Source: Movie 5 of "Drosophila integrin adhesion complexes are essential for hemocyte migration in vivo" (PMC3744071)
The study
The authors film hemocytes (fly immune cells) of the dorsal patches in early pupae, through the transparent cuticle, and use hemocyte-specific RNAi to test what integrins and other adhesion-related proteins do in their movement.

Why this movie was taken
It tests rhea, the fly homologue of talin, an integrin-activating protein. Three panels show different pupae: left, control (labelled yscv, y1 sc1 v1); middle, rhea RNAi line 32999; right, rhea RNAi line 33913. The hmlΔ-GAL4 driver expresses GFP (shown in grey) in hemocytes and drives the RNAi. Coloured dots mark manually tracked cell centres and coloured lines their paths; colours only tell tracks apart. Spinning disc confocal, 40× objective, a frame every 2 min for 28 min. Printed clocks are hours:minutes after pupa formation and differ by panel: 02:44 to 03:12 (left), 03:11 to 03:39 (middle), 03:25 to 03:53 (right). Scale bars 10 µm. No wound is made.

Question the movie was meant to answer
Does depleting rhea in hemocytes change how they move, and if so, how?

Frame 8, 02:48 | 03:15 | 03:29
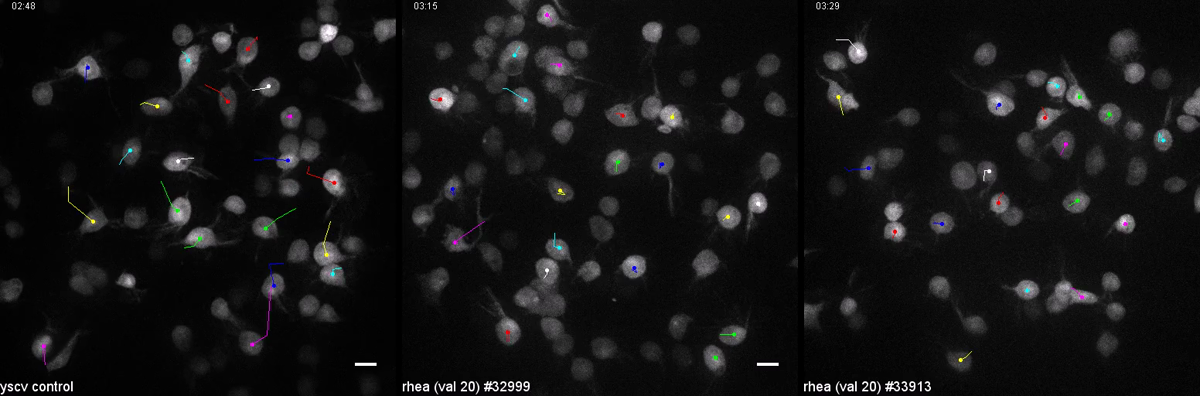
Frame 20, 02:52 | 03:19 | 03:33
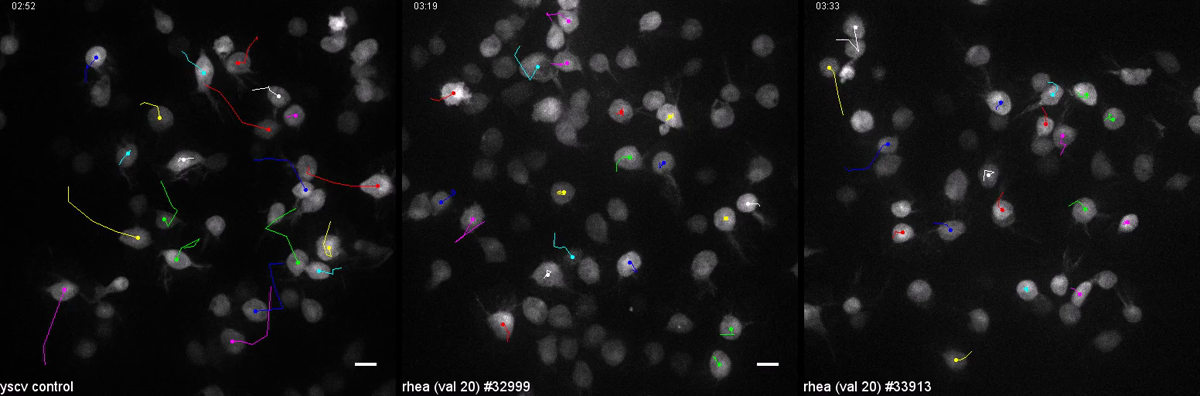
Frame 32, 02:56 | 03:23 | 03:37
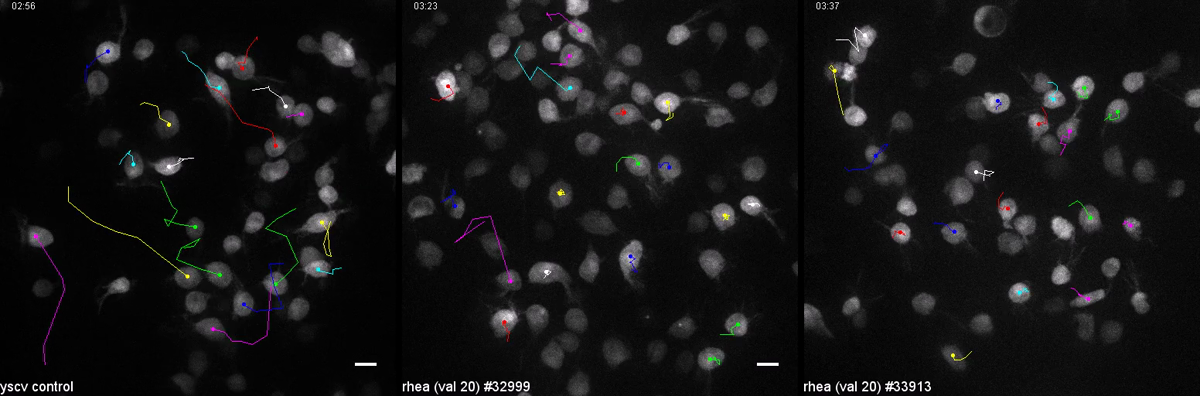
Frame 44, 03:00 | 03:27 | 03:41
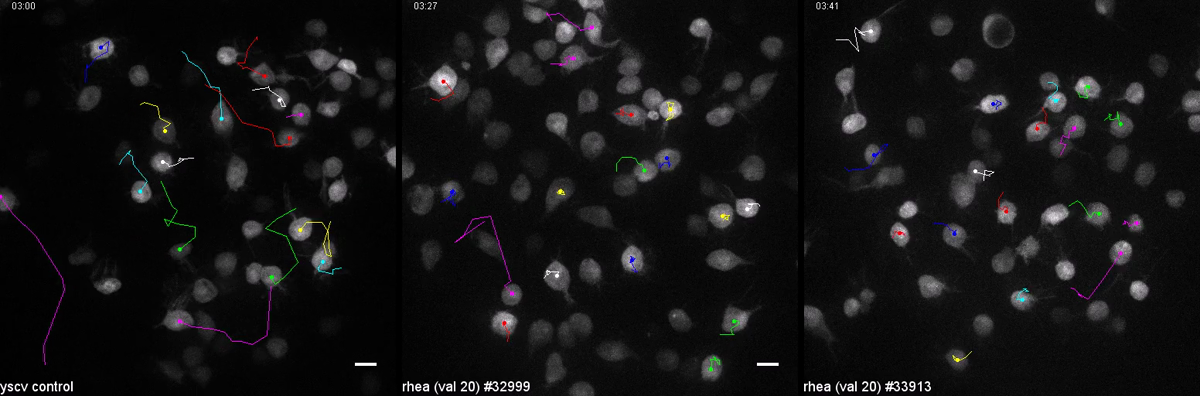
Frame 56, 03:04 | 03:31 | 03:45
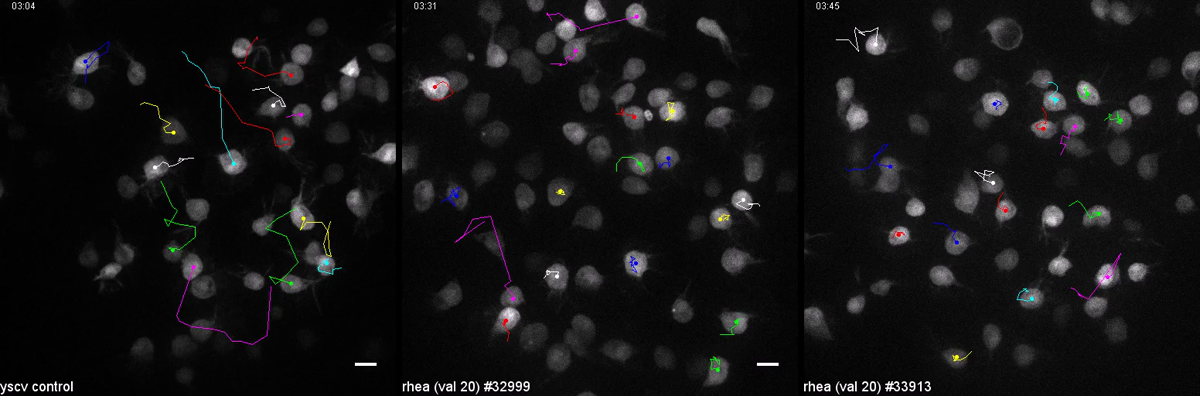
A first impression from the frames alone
Two control hemocytes approach, link by a thin process, touch, then part, with one deflected and stalled. Seen: at 02:54 a teardrop-shaped untracked hemocyte is joined by a thin process to a tracked one. By 02:56 the bodies are almost touching. By 02:58 the tracked cell has turned about 7 µm away, then it moves little for about 8 min. What looks like the same neighbour continues the other way at about 10 µm per step. Known: embryonic fly hemocytes repel each other on contact (contact inhibition of locomotion). Inference: dorsal-patch hemocytes may exchange a short pull and then a repulsive cue through a process, so part of their wandering may be set by collisions. In talin-depleted line 33913 a linked pair instead came to overlap, so separation after contact may need traction. One event cannot separate repulsion from chance passing.

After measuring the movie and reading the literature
Two fly immune cells meet, one turns aside
In one control fly pupa, two moving immune cells appear to link, nearly touch and separate, but only one of the two turns, and comparison with other encounters does not show that control cells repel each other.

Hemocytes in the early fly pupa crawl singly beneath the cuticle. The first reader saw two control cells link, touch and part, and proposed a pull followed by repulsion.

What limits the idea comes first. If contact repulsion sets part of these cells' wandering, control cells should turn from neighbours more than from decoys. They do not clearly do so. In two control pupae, 29 approaches by 18 cells left a residual away velocity of 1.32 µm per step; time-shifted decoys reached 1.10, and reversals were no commoner than with decoys (14% against 12%). Each control pupa alone lies within its decoy range. Depth and cytoskeletal tests cannot be run: movement was analysed on maximum projections, in cells marked only with GFP.

The encounter itself is there, once. At 02:54 an unbroken, forked process joins the pair. At 02:56 the bodies lie about 13 µm centre to centre, the neighbour's edge dented toward the tracked cell. At 02:58 they are apart. But the tracked cell had dropped from about 12.7 to 2.4 µm per step before the near touch. It then moved about 6.5 µm toward the neighbour and about 6.5 µm sideways. The neighbour kept its leftward heading. The stall is unremarkable: 24 of 36 tracked control cells stall as long.

A weaker statement survives only when FAK and zyxin RNAi pupae are added. Over 61 approaches by 36 cells in four pupae, cells kept about a tenth of their approach velocity. Cells with no neighbour that close kept about half, and decoys gave about two fifths. The residual was 1.81 µm per step (interval 0.73-2.86; decoys -0.27 to 0.57). FAK and zyxin cells carry this (2.19, 32 approaches). About 12 of 61 approaches reversed. The loss of approach is measured; whether bodies block each other or signal is untested.

Rhea pupae gave no away residual (21 approaches, interval -1.92 to 1.00), but that overlaps controls, and the cited rhea pair appears to separate later. No talin role is shown.

Figures 1-3, the supplement PDF and most of the text do not measure collisions. The nearest opened paper, PMC4398973, establishes contact inhibition in embryonic hemocytes with a linking fibre, a forward pull and synchronous separation. What could be new here is only its occurrence in the pupa, and that is unproven. I read the event as an ordinary close encounter.

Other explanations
1. Active contact repulsion with a short pull through the process (about 18%). For: link, step toward the neighbour, near touch, separation within about 4 min; concave apposed edge; pooled loss of approach in FAK + zyxin pupae. Against: the neighbour does not turn, while the embryonic response is synchronised in both partners; both control pupae fall inside decoy ranges; no actin or microtubule marker.
2. Chance passing at different depths (about 20%). For: maximum projections; Movie 1 shows cells at more than one depth. Against: unbroken link, and edges that face each other across a gap rather than overlap. Untestable here.
3. Tracking identity error (about 2%). The tracked cell brightens from about 50 to 88 grey levels between 02:54 and 02:56, but its position is continuous.
4. Talin needed for separation: not supported. The 33913 pair appears to separate by about 03:37-03:41 (by eye). Rhea: 21 approaches by 17 cells, residual -0.45, CI -1.92 to 1.00; a synthetic 2 µm recoil in rhea data was detected (p 0.0175). The interval overlaps that of controls, so no genotype difference is shown.

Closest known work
Nearest opened: PMC4398973 (Cell 2015, passages). In embryos, hemocyte lamellae overlap about 105 s before microtubule alignment with forward acceleration, an actin fibre links the cells, then both retract and separate. Neither fibre nor repulsion follows contact with a static cell's lamella or with a cell's rear. Same: hemocytes, and link, approach, part. Differs: pupal dorsal patch, no cytoskeletal marker, 2-min frames, only one partner deflected. Left as new: only a possible occurrence at another stage, unproven.
PMC3863427 (opened at passages): prepupal motility after ecdysone; no collision analysis in the passages returned.
PMC2872918 (Stramer 2010, contact repulsion in embryonic macrophages): not available; known by title only.
PMC3252279 (post-embryonic haemocyte behaviour): not opened, may bear on this.

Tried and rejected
Every contact test is listed. A check, with a track reader that lost fast steps: no away bias in controls. A check, improved reader: controls under 12.5 µm, n=11, residual 1.29 against null sd 1.21 (not significant); 12.5-16 µm, n=19, 1.49 against 0.79; pooled within 16 µm, n=30, 1.41, p 0.015 (one-sided, steps treated as independent, uncorrected, cut-off chosen here). Fast control movers next to a neighbour slow more (next/previous speed 0.57 near, 0.81 far), but rhea and mys fast movers also slow near neighbours (0.45, 0.49), and far ones nearly as much (0.59, 0.42). Mys under 12.5 µm, n=10, gave 1.06 against null sd 0.49, so an effect in mys is not excluded; within 16 µm it vanished (-0.31). Recoil injection in controls was added on top of the real residual and overstates power there. Time-shifted decoys are conservative, because many neighbours hardly move. Dim cells as decoys: -1.93 (n=19), few cases. The reader skips white tracks and gives mean speeds below the published means. Yv in Movies 3, 4, 7 and yscv in Movies 3, 5 are shared recordings and were counted once.

